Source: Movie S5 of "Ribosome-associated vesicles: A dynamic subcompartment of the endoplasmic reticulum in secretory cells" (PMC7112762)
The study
The authors use live-cell light microscopy and cryo-electron tomography to examine the organisation and dynamics of the endoplasmic reticulum (ER) in secretory cells, including insulin-secreting INS-1E cells and neurons.

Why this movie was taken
It extends live ER imaging from INS-1E cells to neurons, whose thin dendrites make small structures easier to see. Primary rat cortical neurons (from E18 embryos) were transfected at 7 days in vitro with mNeon-KDEL, a fluorescent protein retained in the ER lumen, and imaged about 14 h later at 37°C. No drug treatment is described. Single grey-scale panel; bright signal is mNeon-KDEL. Methods: high-speed wide-field 3D microscopy, 15 z positions 0.3 µm apart, 0.8 s per stack, each time point shown as an extended depth of focus projection. The printed clock runs from 0:00:00 to 0:00:52, probably h:mm:ss, over 106 frames (about 0.5 s per frame, which does not match the stated stack time). Scale bar 10 µm. The red box is not explained in the available text.

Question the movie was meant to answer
How is the ER lumen marker distributed along the dendrites, and does its distribution change over time?

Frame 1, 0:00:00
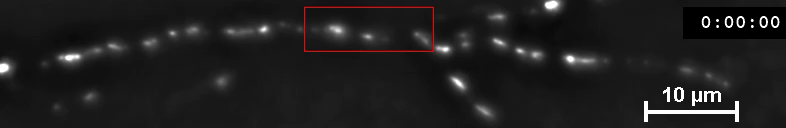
In these young cortical neurons, the ER reaches from the soma into the dendrites, where it supports protein folding, lipid synthesis and calcium storage. mNeon-KDEL fills its lumen and is kept there because KDEL receptors return escaped protein from the Golgi. In most cells the ER is known to be one continuous membrane system of tubules and sheets, and in thin dendrites it can narrow to a few fine tubules, so the brightness at each point mainly reflects how much lumen, and how much marker, lies there. The movie asks whether that lumenal content is spread evenly and whether it moves over under a minute.

At the start, the marker is clearly uneven. Along the long dendrite, and in the processes near the apparent branch or crossing, it sits in round to elongated accumulations, many about 1–2 µm long, separated by stretches that are dim or almost dark. In the close-up, a very bright accumulation and a faint one are separated by a gap with almost no signal. Those gaps could hold tubules too narrow to contain detectable marker, or the ER could be truly interrupted; a lumenal probe in wide-field imaging cannot decide. Swollen ER, or separate ER-derived carriers, are both possible identities for the bright spots. One frame cannot show whether they are stable or exchange content.

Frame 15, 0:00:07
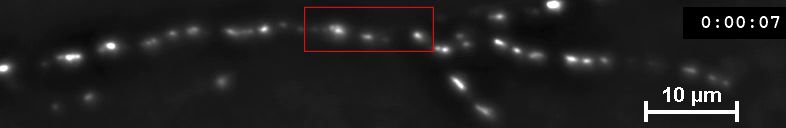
The ER lumen rearranges within seconds, so these accumulations are not fixed stores. In one segment of the long dendrite, a faint strand initially leads from a very bright ER body toward a dimmer, elongated one. Over about 4 s the dimmer body contracts into a compact spot. Then, within about 2 s, the strand disappears, its faint middle part joins the spot, and the spot brightens strongly, leaving a dark gap beside the original bright body. The spot's total signal roughly doubles, so it gains content and does not merely compact. The lost strand accounts for less than half of that gain; the bright body may have supplied more, since its displayed core is clipped and could hide a loss. Marker probably drained or was pulled out of the strand as a tubule narrowed, retracted or broke, and a still-connected tubule too thin to detect remains possible.

Elsewhere, an elongated body near the branch rounds up, and beyond it a bright body with a tail resolves into three more even beads, suggesting that lumenal content spread along it. Many other accumulations hold their positions, so remodelling is local rather than bulk flow along the dendrite.

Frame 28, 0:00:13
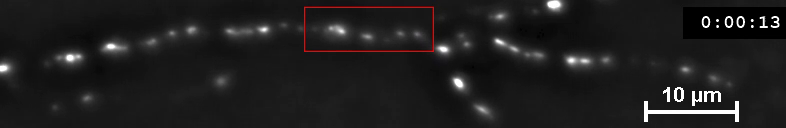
A single ER accumulation now gives up part of its lumenal marker as a moving packet, the reverse of the gathering seen earlier. The compact body at the branch-side end of the boxed segment first dims and stretches along the dendrite. By about 11 s it resolves into two faint beads, and by 13 s these are nearly 2 µm apart, because one stays at the original site while the other moves away from the branch at roughly 0.3–0.4 µm/s. That steady speed would fit pulling by a microtubule motor or on a growing microtubule tip, though squeezing of lumen through a narrowing tubule is also possible.

Both beads look dimmer than their parent, yet together they keep about 90% of its signal, so the content is divided rather than lost. The neighbouring pair nearer the branch fuses into one brighter body, but its total signal barely changes, so its own merging explains the brightening. In the descending process, a rod-like body also shortens and rounds up.

Far out on the long dendrite, the spot that had taken up the strand begins to spread a tail toward the branch, the opposite direction. Most other accumulations stay in place, so remodelling remains local.

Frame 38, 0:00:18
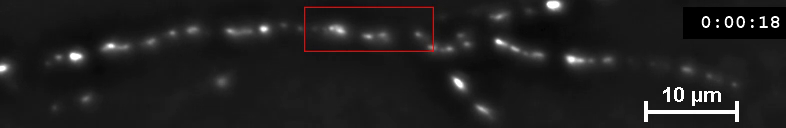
The ER body that formed by fusion next to the branch now divides again, so joining and splitting are reversible within seconds. It keeps its shape until about 15 s, then stretches abruptly along the process into two dimmer beads joined by a faint bridge, about 2 µm apart by 18 s. The leading bead advances toward the boxed segment, suggesting that a tubule still links the pair and that marker is being redistributed along it.

In the boxed segment, the outgoing bead keeps moving away from the branch at roughly 0.4 µm/s, broadens, and draws up beside the next accumulation without clearly fusing. Its sister stays put. Sustained one-way movement with little loss of signal fits microtubule-based pulling, though flow of lumen through a narrow tubule remains possible.

Far out on the long dendrite, the spot filled earlier extends its tail about 2 µm toward the branch, losing signal as the tail gains it, and the neighbouring very bright body draws its lobes into one while a small bead separates on its outer side. In the dendrite beyond the branch, two neighbouring accumulations merge at about 16 s, then most of the marker settles at one end, leaving a weak tail. Many other accumulations remain in place.

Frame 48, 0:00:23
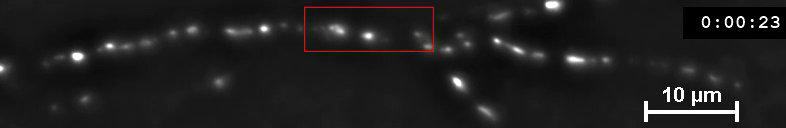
In the boxed segment, the travelling ER packet reaches the next accumulation and unloads into it. The bead that left the branch-side body at about 10 s, 1.5 µm short of the stationary dim accumulation at 18 s, closes the gap and joins it between about 20 and 21 s. The merged body rounds up by 23 s and shines much brighter; its total signal nearly doubles, and the gain roughly matches what the packet was carrying. So marker really was delivered some 4–5 µm along the dendrite, and compaction is not the main cause of the brightening. A dilation running along a hidden tubule and a separate ER carrier fusing with the accumulation both fit.

Beside the branch, the leading bead of the divided pair stops advancing at about 20 s but brightens, so marker stays with it. The lobed accumulation farther from the branch remains unfused.

Beyond the branch, the body nearest the crossing loses its tail through a visible bridge from about 20 s, and the next body outward lengthens and brightens by 23 s. The two together keep the same signal, so lumen has passed from one to the other along a connection. Most other accumulations stay put.

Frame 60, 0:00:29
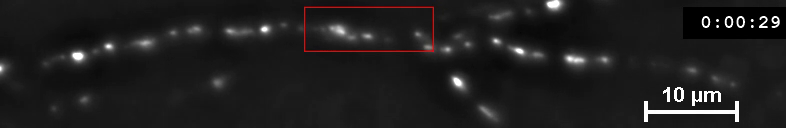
The packet of ER lumen in the boxed segment now leaves its stopping place and continues away from the branch, so that dilation lasted only a few seconds. The body stays compact and bright until about 25 s, then stretches along the dendrite and dims. By 27 s a faint bead has separated and moves outward at roughly 0.2 µm/s, touching the lobed accumulation by 29 s. The stationary accumulation returns to its earlier place and nearly its earlier brightness, and the signal it loses reappears in the bead and at the near side of the lobed body. The content that came in has therefore gone out again on the same side it was heading, which favours a moving packet and a persisting tubule or microtubule track over simple spreading. Fusion with the lobed body is not yet resolved.

Farther along this dendrite, marker moves the opposite way: the tail that the outer spot had extended toward the branch detaches at about 24 s and coalesces with a weak neighbour within about 2 s, raising that neighbour's signal by about half. Beyond the branch, the body that had been fed through the bridge rounds into a bright core, and the next one evens into two lobes. Most other accumulations stay in place.

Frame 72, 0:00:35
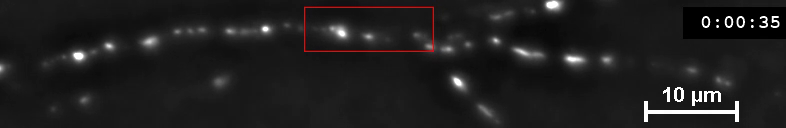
Fusion, spreading and compaction of the ER lumen now go on at once in neighbouring stretches of dendrite, so each site seems to be remodelled independently. In the boxed segment, the outgoing bead joins the lobed accumulation between about 30 and 33 s. The combined body brightens on the side where the bead arrived, and its total signal settles about a quarter above its earlier level, so marker has been handed from one dilation to the next.

Far from the branch, an elongated body extends a faint tail toward its very bright neighbour. By 31 s a dim bead lies midway in the gap, about 2 µm from either body. It lingers for about a second, then smears back toward its source and is lost as that body becomes compact. The bright neighbour shows no gain, so this was probably a returning excursion, perhaps along a tubule too thin to detect.

Beyond the branch, one accumulation spreads its marker into an even rod, while the next, two-lobed one sends a faint tail toward the branch at 31–33 s, withdraws it within about a second, and contracts into a single brighter body. Near the crossing, one small bead spreads into a dim streak by about 30 s. Most others stay put.

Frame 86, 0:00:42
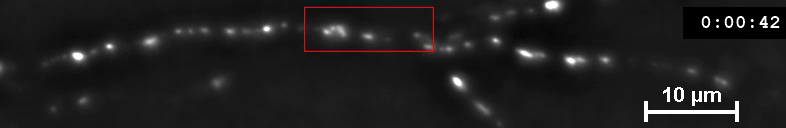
The ER dilation that received marker in the boxed segment now spreads it through itself, toward the side away from the branch. Its compact bright core weakens by 36 s and disperses by 38 s into a lobed body. A small bead at its outer side stays fixed while marker appears beyond it by 40 s and moves outward at roughly 0.2 µm/s. By 42 s the dilation has opened into a curved rod, the fixed bead and a brighter outer bead, together spanning about 2.5 µm. The total signal of the whole group does not fall, so the lost peak brightness is spreading rather than loss. Lumen probably flowed through a tubule alongside the fixed bead, though physical pulling of a carrier is possible. The arched shape suggests looped tubules, perhaps bent around another organelle.

Beyond the branch, the evenly filled rod gathers its marker into a bright core that begins to shift outward over its weaker neighbour, and farther out two faint beads coalesce and then partly separate again. Most other accumulations stay put.

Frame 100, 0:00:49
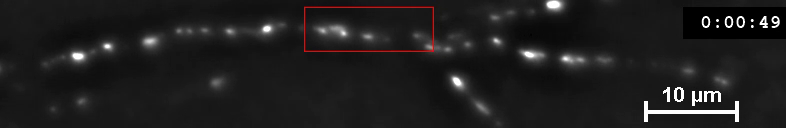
The ER in the boxed segment now launches marker outward a third time. The outer bead of the arched group first merges back by about 44 s, then re-emerges and from about 46 s travels away from the branch at roughly 0.2 µm/s, opening a dim gap behind it by 49 s. The rest keeps its arched shape and gathers into a brighter core at its branch-side foot, so the group is parting rather than straightening. A retreat followed by renewed advance would fit intermittent pulling on a tubule or carrier, though pulsed flow of lumen is also possible.

In the dendrite beyond the branch, one of the brightest dilations spreads its marker. The two-lobed body that had contracted there earlier keeps a compact core until about 43 s, stretches along the dendrite by 45 s, and dims by 48 s. By 49 s a smaller core lies at its branch-side end, followed by faint beads. Its outer neighbour also fades and elongates from about 47 s. The signal summed over this stretch falls by less than a tenth, so most of the marker has spread locally; a little may have entered tubules too thin to detect. The adjacent bright body creeps outward over its weaker neighbour. Most other accumulations remain in place.

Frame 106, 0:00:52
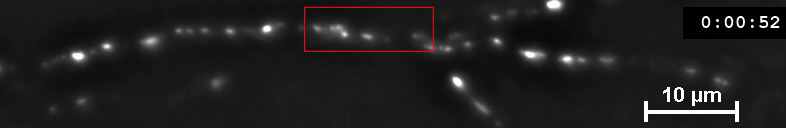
The dendritic ER keeps shifting lumenal marker within short stretches while its overall pattern of accumulations persists. In the boxed segment, the outer bead continues away from the branch and by 52 s lies well clear of the arch, about 1.5 µm beyond where it set out at 45 s. The arch remains, with its brightest core at its branch-side foot. This packet is dimmer and more drawn out than when it set off, so some marker may be left behind along its path.

Beyond the branch, the dilation that had just dimmed partly refills its branch-side core, which brightens by about 50 s and stays compact to the end. The adjacent bead loses about as much signal as the core gains, so marker was probably drawn back from it. The outer neighbour stays dim and elongated.

Most other accumulations, including the brightest in view, stay within about a micrometre of where they began, but their content is not fixed: on the long dendrite, one bright body has brightened as the dim rod beside it faded, and the body at the recorded end has almost disappeared, draining or sliding out of view. Over the whole recording, lumenal content is uneven and locally exchangeable, but this probe cannot show whether the dark gaps are continuous tubules or breaks.

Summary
Dendritic ER supports protein folding, lipid synthesis and calcium storage. mNeon-KDEL is retained in its lumen, so brightness mainly reports local lumenal volume and marker content. From the first frame, these dendrites carry discrete accumulations separated by dim or dark gaps.

Many accumulations keep their positions for 52 s, while others trade content. By 7 s, one strand has drained or retracted into a compact spot. The clearest event runs through the boxed segment: at about 10 s a packet leaves a body near the branch, its sister staying behind. The packet joins a stationary accumulation at 20–21 s, leaves by 27 s, joins a lobed body by 33 s, and marker emerges on its far side by 42 s and moves clear of it by 52 s. At each handover, the signal gained by one site roughly matches that lost by the other. Farther out, the spot filled at 7 s passes marker the opposite way, into a neighbour at about 25 s. Beyond the branch, one body feeds the next through a visible bridge between about 20 and 27 s, and a bright body spreads at 45–49 s and partly regains its core by 50–52 s.

Tubule flow, microtubule-based pulling and fusion or fission of separate ER pieces could all contribute. The movie does not separate them.

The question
The lumen marker is unevenly distributed along the dendrites, mostly in round or elongated accumulations, and this distribution changes within seconds. The frame at 0 s shows the unevenness. The boxed segment shows change most clearly: two separated beads at 13 s, a brightened middle body at 23 s, a bead reaching the lobed body at 29 s, an arched form at 42 s and a departed outer bead at 52 s. Many accumulations elsewhere stay put, so redistribution takes place as discrete transfers between neighbours, and there is no bulk flow.

The movie answers both parts clearly at this resolution. It only partly explains them, because a lumenal probe in wide-field projections cannot tell thin connecting tubules from real breaks, or dilated ER from separate ER-derived carriers. It also has no untreated reference for a smooth ER: in cultured hippocampal neurons the resting dendritic ER was continuous by photobleaching and fragmented reversibly after NMDA-receptor stimulation [PMC2668765], so stress or overexpression could contribute to the beading here.

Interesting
1. One packet seems to cross the boxed segment by stop-and-go movement, about 11 µm away from the branch in some 42 s, at roughly 0.2–0.4 µm/s while moving, pausing at two accumulations. The longer recording of the same dendrite (Movie S4) shows many more tracks, mostly in this direction, with a few slower ones the other way. This could reflect a persistent tubule or microtubule track. Confidence is high for the path up to 33 s, moderate that the marker emerging afterwards is the same material, and low for the mechanism; the speeds depend on the uncertain clock. Test: co-image microtubules and EB3, and add nocodazole or inhibit kinesin or dynein.

2. Many accumulations persist while packets pass through them; the middle one in the boxed segment returns to nearly its earlier place and brightness after the packet leaves. They are perhaps held at spine bases, plasma-membrane contacts or mitochondria. Confidence is high for persistence over 52 s and low for anchoring. Test: co-image these structures, disrupt tethers and record for longer.

3. Marker is handed between accumulations with roughly balanced gains and losses, sometimes across dark gaps and sometimes along a visible bridge. Hidden continuity is plausible, but a carrier that fuses and buds again would look the same. Confidence is high for transfer at 20–21 s and 33 s, with the limit that projection and clipped bright cores make intensities approximate. Test: photoactivate one accumulation, use FLIP with an ER membrane marker, and examine the same gaps by correlative cryo-electron tomography.

